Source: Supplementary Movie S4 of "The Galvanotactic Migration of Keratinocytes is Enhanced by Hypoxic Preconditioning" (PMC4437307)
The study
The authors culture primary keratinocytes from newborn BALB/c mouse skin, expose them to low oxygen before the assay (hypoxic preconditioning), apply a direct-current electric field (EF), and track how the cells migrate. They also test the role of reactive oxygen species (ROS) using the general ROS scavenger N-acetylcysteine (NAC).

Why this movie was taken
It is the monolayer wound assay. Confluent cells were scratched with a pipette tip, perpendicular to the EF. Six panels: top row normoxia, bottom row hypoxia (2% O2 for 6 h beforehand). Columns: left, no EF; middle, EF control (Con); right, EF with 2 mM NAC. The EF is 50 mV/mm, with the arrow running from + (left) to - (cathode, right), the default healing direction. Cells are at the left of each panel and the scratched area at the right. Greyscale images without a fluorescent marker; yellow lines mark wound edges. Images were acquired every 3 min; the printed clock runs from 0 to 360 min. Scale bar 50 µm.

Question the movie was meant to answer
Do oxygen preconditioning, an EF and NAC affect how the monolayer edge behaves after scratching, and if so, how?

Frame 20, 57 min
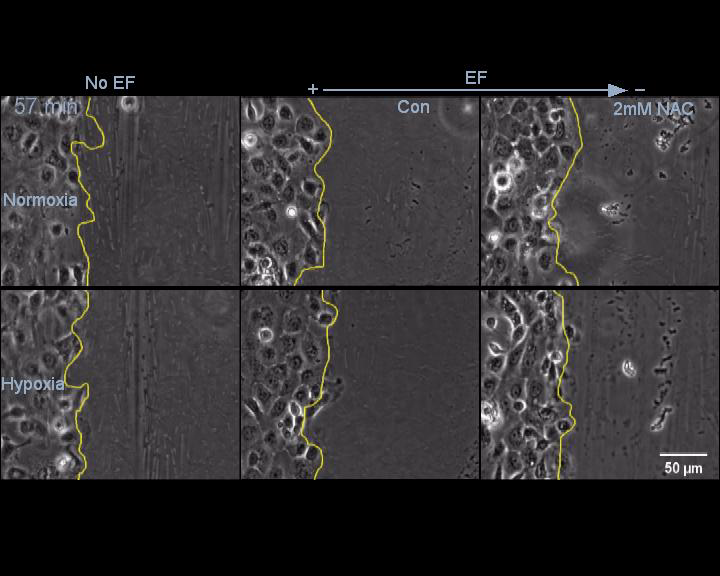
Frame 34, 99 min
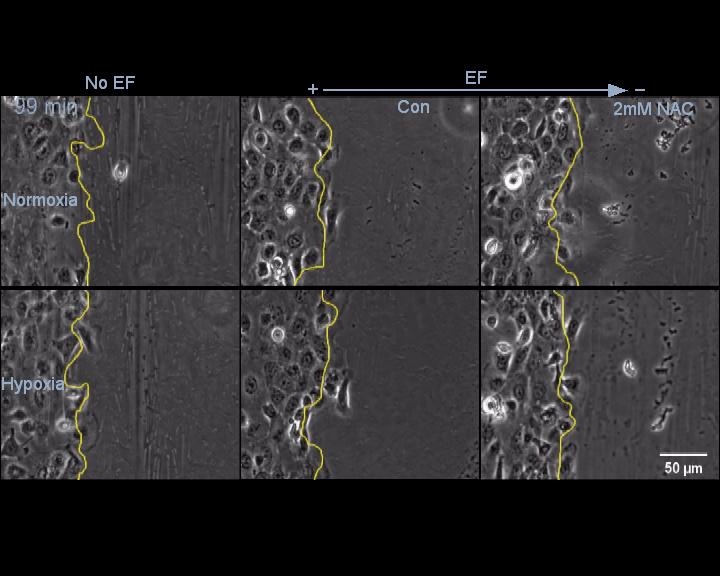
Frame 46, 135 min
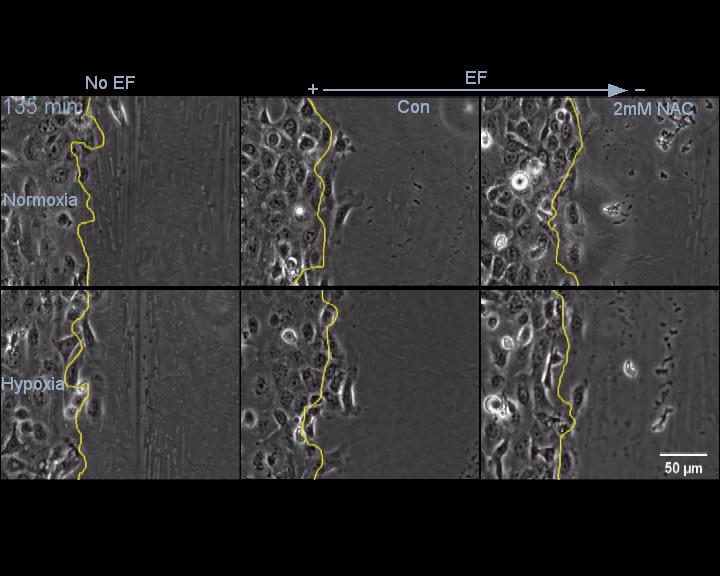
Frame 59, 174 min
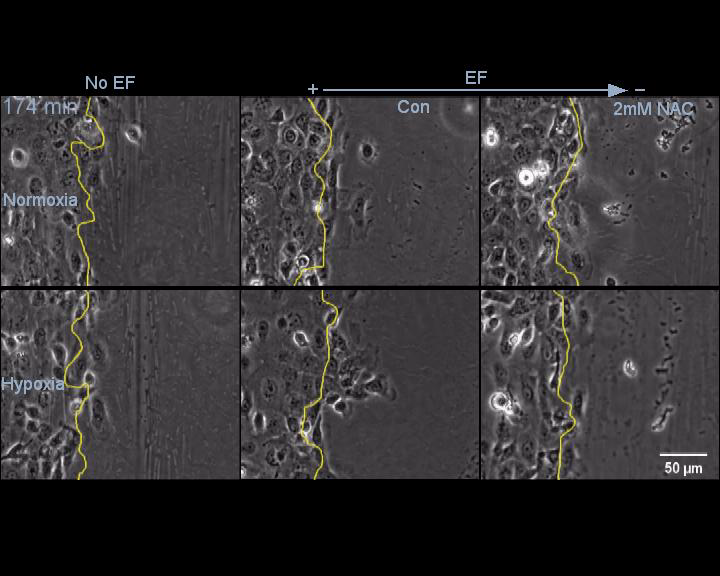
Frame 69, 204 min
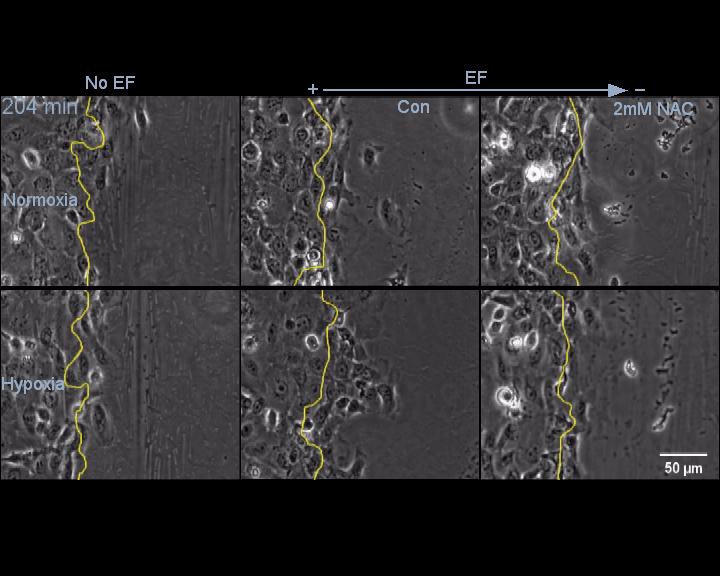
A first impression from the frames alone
The sheet interior moves steadily toward the cathode from about the time the edge first protrudes, while tip cells surge and stall. Seen: a bright-rimmed feature deep in the sheet barely moves until about 45 min, then drifts almost straight toward the cathode at a nearly constant pace, crosses the old margin by about 250 min and has gone roughly 100 µm by 357 min. That is most of the front's advance. It starts when the first edge protrusions become clear, with no obvious delay for the distance from the edge. Known: in many epithelial wounds motion spreads backward from the edge, row by row. Inference: interior cells may be responding to the field directly or may be coupled over a long range, so bulk flow could be the engine and the stop-and-go leaders only its irregular boundary. This bears on the pulled-versus-sensing question my notes left open. One tracer cannot settle it, and it may be a cell riding on top or an intercellular opening.

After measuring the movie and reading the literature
In a field, deeper skin cells start first
In one movie, when an electric field pointed into a scratch wound, mouse skin cells several rows behind the edge began drifting together toward the wound, usually before the bodies of the edge cells moved, and this early drift was much weaker without the field or with an antioxidant.

Whether interior cells sense the field or push the edge cannot be tested in this movie: it has no unwounded sheet, force measurement, junction block or field switch. What can be tested is who moves when.

The first reader's bright-rimmed object is a rounded cell carried in the hypoxic, field-treated sheet. Neighbouring cells move at similar speed throughout, so it is a fair tracer. It moved 111 µm toward the cathode in 6 h, about four-fifths of the front's 137 µm.

The reported pause until 45 min is wrong. All six panels share a stage drift of about 4 px that hid early motion. Corrected, the cell has moved 8 µm by 36 min and shows no step at the first protrusion.

The wider pattern holds in both field panels. In the first hour the interior moves at 14 µm/h against 9 at the margin in hypoxia, and 8.5 against 2 in normoxia. In hypoxia, 8 of 10 deep cells start before all 4 margin cells. In normoxia all 10 start before the margin median, but only 3 of 10 before the earliest of 5 margin cells. Displacement at 120 min falls toward the margin in both panels; at 60 min the difference is not significant. A synthetic test showed no margin bias. Interior displacement at 120 min is about four times larger with the field than without.

Several measurements limit this. A rough front outline does not lag the interior, so only cell bodies are shown to be late, and early lamellipodia could still pull. After 120 min the hypoxic margin is faster than the interior. Without a field the interior also outruns the margin later on, so slow or damaged margin cells contribute. The hypoxic NAC panel has a weak depth trend too, and NAC delays the interior flow rather than abolishing it. There is one field per condition, about 85 µm of sheet, and no other monolayer movie.

The most likely reading, at about even odds, is that interior cells respond to the field themselves. An inward-travelling delay, the usual no-field order (PMC7235313, abstract), was not seen among cell bodies.

The source paper plots faster cathodal movement in monolayers, pooled over place and time (Figure 5D-E). That edges respond less than bulk is published for MDCK sheets and noted for mouse skin (PMC10925272, PMC8962779, PMC8307614). The remaining addition is the onset order in a scratch at a weak field: a new case of a known kind.

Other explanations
(1) Margin cells are slow because scratching damaged them or they must re-spread; the lag says nothing about field sensing (25%). For: interior also outruns margin without a field. Against: does not explain the field-dependent early interior flow. Can coexist with the favoured reading.
(2) Passive long-range transmission: cells left of the frame drive the flow (12%). Not excluded; deepest visible cells start no earlier than the next band (30 vs 24, 63 vs 51 min), which is mildly against.
(3) Pulling from the edge (10%). For: front outline in Hypoxia EF has moved 16 µm by 60 min, so lamellipodia could pull before cell bodies move. Against: onset of cell bodies runs the other way in most cells.
(4) Stage drift, overlay or tracking artefact (3%). Drift explains the apparent 45-min pause, not the flow: over 0-60 min the interior in text-free bands of no-EF panels reads -1.1 to 0.5 µm/h, and the synthetic test shows no margin bias. Static labels probably inflate left-column early speeds to about 5-8 µm/h (inference).
(5) Loose floating cell or gap: rejected; neighbours move with it.

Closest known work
Nearest: PMC8307614 (Shim 2021, passages opened): primary mouse skin monolayers, x-velocity kymographs under a field, leading-edge retraction when adhesion is strong; states that edges less responsive than the bulk had been noted before. Same cell type and contrast; differs: stencilled tissue, no scratch, no ROS test. Its kymograph figures were not viewed, so it may already show interior-first onset.
PMC10925272 (Martina-Perez 2024, passages opened): MDCK edges far slower than bulk during electrotaxis, modelled as weaker edge sensitivity.
PMC8962779 (Wolf 2022, passages opened): MDCK edges and bulk treat one field command differently.
PMC10365154 (passages opened): HaCaT sheets, leader-cell view, anodal.
Abstract or opening only: PMC7235313, no-field motility wave from the edge inward, the opposite order; PMC6110746, follower mechanics before leaders emerge.
Left as new: the onset order in a fresh scratch at a weak 50 mV/mm field, with NAC delaying the early interior flow, in one field per condition.

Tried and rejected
First tracker stuck on the yellow line after frame 84; redone with the line masked and frames registered. Texture-based front: noisy (it goes to -9 µm in the static normoxia no-EF panel), but it does not show the front outline lagging, so 'the edge waits' was narrowed to cell bodies. Link to first protrusion rejected. 'NAC abolishes the flow' rejected: it delays it, with late Hypoxia NAC interior at 25-28 µm/h. 'Hypoxia speeds interior onset' not supported statistically. Crowding at the edge was suggested by eye but not counted, so it is not claimed. A sheet-scale electrotaxis propagation paper recalled from memory was not found by search and is not used.

